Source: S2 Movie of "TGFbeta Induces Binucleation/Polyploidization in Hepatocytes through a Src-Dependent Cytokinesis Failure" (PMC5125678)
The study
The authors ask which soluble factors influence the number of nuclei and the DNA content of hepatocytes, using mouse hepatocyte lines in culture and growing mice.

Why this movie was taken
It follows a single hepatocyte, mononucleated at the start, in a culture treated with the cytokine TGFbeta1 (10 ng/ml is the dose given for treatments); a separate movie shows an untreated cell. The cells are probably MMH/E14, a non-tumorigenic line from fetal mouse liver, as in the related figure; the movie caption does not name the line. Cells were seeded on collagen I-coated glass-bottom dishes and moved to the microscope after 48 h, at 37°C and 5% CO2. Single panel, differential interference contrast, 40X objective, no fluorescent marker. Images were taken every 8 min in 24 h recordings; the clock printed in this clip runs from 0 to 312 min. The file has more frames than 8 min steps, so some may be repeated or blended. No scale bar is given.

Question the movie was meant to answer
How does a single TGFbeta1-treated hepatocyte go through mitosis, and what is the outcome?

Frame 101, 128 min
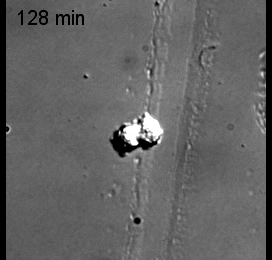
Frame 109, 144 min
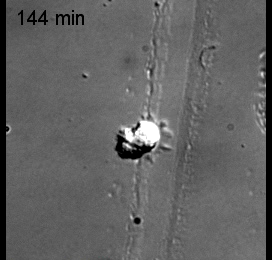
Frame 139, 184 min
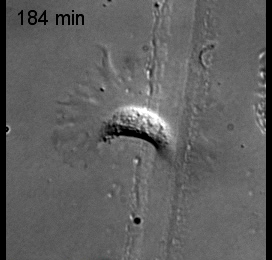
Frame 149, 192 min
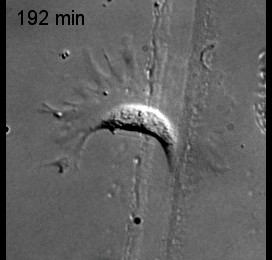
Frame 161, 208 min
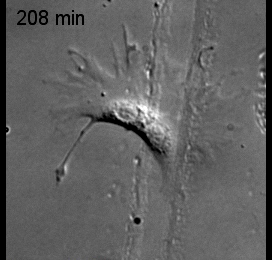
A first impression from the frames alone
The regressing furrow side stays free of lamellae and appears to become the rear of the respreading cell. Seen: at 152 min ruffles spread around much of the body, but the flank carrying the ragged lobe and cleft remnant spreads least. By 160 to 168 min the indentation lies there, and by 176 to 192 min the same flank is a smooth contractile-looking arc, with lamellae only at the ends and opposite side. Known: RhoA activity builds the cleavage ring and can antagonise Rac-driven protrusion. Inference: leftover furrow cortex could be recycled into the rear actomyosin arc, so a failed division would itself set the polarity of the binucleate cell. Local substrate differences or chance asymmetry of adhesion are alternatives.

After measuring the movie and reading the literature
Failed division leaves one temporarily bald cell edge
In the one mouse liver cell filmed failing to divide, the lower-left edge stays smooth and without protrusions for about 70 minutes as the cell flattens again, but the film cannot show that this edge comes from the division groove, and the cell later moves towards it, so it is not a lasting rear.

What cannot be tested comes first. The claim needs the furrow cortex followed into the bald edge, its contractile state seen, and several failed divisions. The movie offers one failed division, no molecular marker and one image every 8 min, and the cell turns between images. Furrow origin is therefore untested.

What is seen is a real but brief asymmetry. After the furrow regresses in this TGFbeta1-treated hepatocyte, lamellae spread on most sides while the lower-left flank stays nearly empty from about 160 to 224 min. Varying centre, threshold and annulus leaves the gap on this side in at least 46 of 54 settings at each time from 160 to 224 min, but in only 39 of 54 at 152 min. From 184 to 216 min that flank is a smooth concave arc.

Its link to the furrow is ambiguous. At 160 and 168 min an indentation lies 23-36 degrees from the bald side, as the first reader saw. At 128-144 min, when the cleft is clearest, the nearest cleft end is 41-75 degrees away, about what chance gives. The small ragged lobe points closer to the bald side, but that reading is by hand, was chosen after the fact, is not independent of the furrow angle, and automatic lobe detection failed. The shadow direction of the optics also favours this axis. I keep the lobe as a lead only.

The word "rear" came out against the movie. Between 192 and 312 min the body travels about 67 pixels towards the bald side, occupying the formerly bare area by 248 min. Against a simple reading of refilling, the sector beyond the moving body stays sparse until 288 min and only partly recovers from 296 min.

Ordinary behaviour suffices. The same cell makes smooth arcs on two other sides in interphase, with no furrow. The single control division forms an arc across its cleft after dividing normally; this fits bridging between two spreading ends, though a furrow link would predict it too. Substrate block and footprint memory are unlikely but not excluded.

The source paper reports regression and binucleation; all six figures were opened and none shows the crescent. Its RhoA-GTP loss from the midbody concerns other, fixed cells. The nearest paper opened describes respreading into the mother's footprint after completed division; Rho-Rac antagonism is also published. What remains new is a description in one cell. Myosin imaging at one-minute spacing across many failed divisions would decide.

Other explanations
1. Leftover furrow RhoA/myosin cortex suppresses protrusion and makes the edge (about 10%). For: indentations at 160-168 min; the control arc at its cleft; published Rho-Rac segregation. Against: early furrow ends 41-75 deg away; at 152 min ruffles W to N where the 144-min notch pointed. Cortex could not be followed through the turning. Source Fig 4 shows midbody RhoA-GTP more often missing after TGFbeta1, which weakens the premise but is other, fixed cells.
2. Bridging geometry only: a groove between two spreading lobes is concave without inherited signal (about 20%). For: control pair. Against: the same early-angle mismatch as rival 1.
3. Local substrate block or scratch (about 4%). Against: the cell covered part of this area before mitosis (0.42-0.63 active in a fixed SW box at 48-88 min) and the body occupies it from 248 min; lamellae cross the scratch elsewhere.
4. Memory of the footprint (about 3%). Against: the smooth side was N before mitosis, SW after. The SW sector was also low before mitosis at 64-80 min (0.21-0.24), so it is not fully excluded.
5. DIC shadow or display artefact (about 3%). For: the bald side lies near the shadow axis and the dark edge is exaggerated. Against: the gap is measured outside the body by unsigned change from background and survives most settings.

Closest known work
Nearest opened: PMC7614879 (passages): daughters respread along retraction fibres into the mother's footprint; Ras or reduced adhesion alters this. Same: patterned respreading after mitosis. Differs: completed divisions, no furrow-derived edge.
PMC7705106 (opened, passages): Rac/Arp2/3 antagonise Rho in echinoderm cleavage; its introduction cites Rho at the equator and Rac in post-mitotically spreading regions. Same: the premise. Differs: no respreading binucleate cell.
PMC5863766 (opened, passages): rear-first symmetry breaking with myosin II under a repellent in Dictyostelium. Differs: not after mitosis.
PMC5412395 (opened, passages): v-Src furrow regression and binucleation. Differs: no polarity in the passages read.
PMC7349700, PMC9016623 (not opened; abstracts): unilateral furrows in multinucleate Dictyostelium.
Left as new: only a description, in one cell, of a temporary bald concave flank during respreading after furrow regression. Ten title/abstract searches found no paper on a furrow-derived rear; that is a limited search.

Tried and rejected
Automatic lobe detection by watershed-type peaks found one lobe at 128-144 min and a spurious second at 152, so lobe directions remain hand-read. Long axes are biased by the DIC shadow. A first radial kymograph had jumping centres. Lamella fractions in a check had high background (about 0.4) and were not used; its outlines at 144-160 min partly follow ruffles. Dim images at 232-240 min doubled the threshold in a check and were set aside. The fixed-box rise at 248 min includes the body itself and so shows occupation, not lamellae. Gap placement at 152, 176 and 184 min is less stable than later.

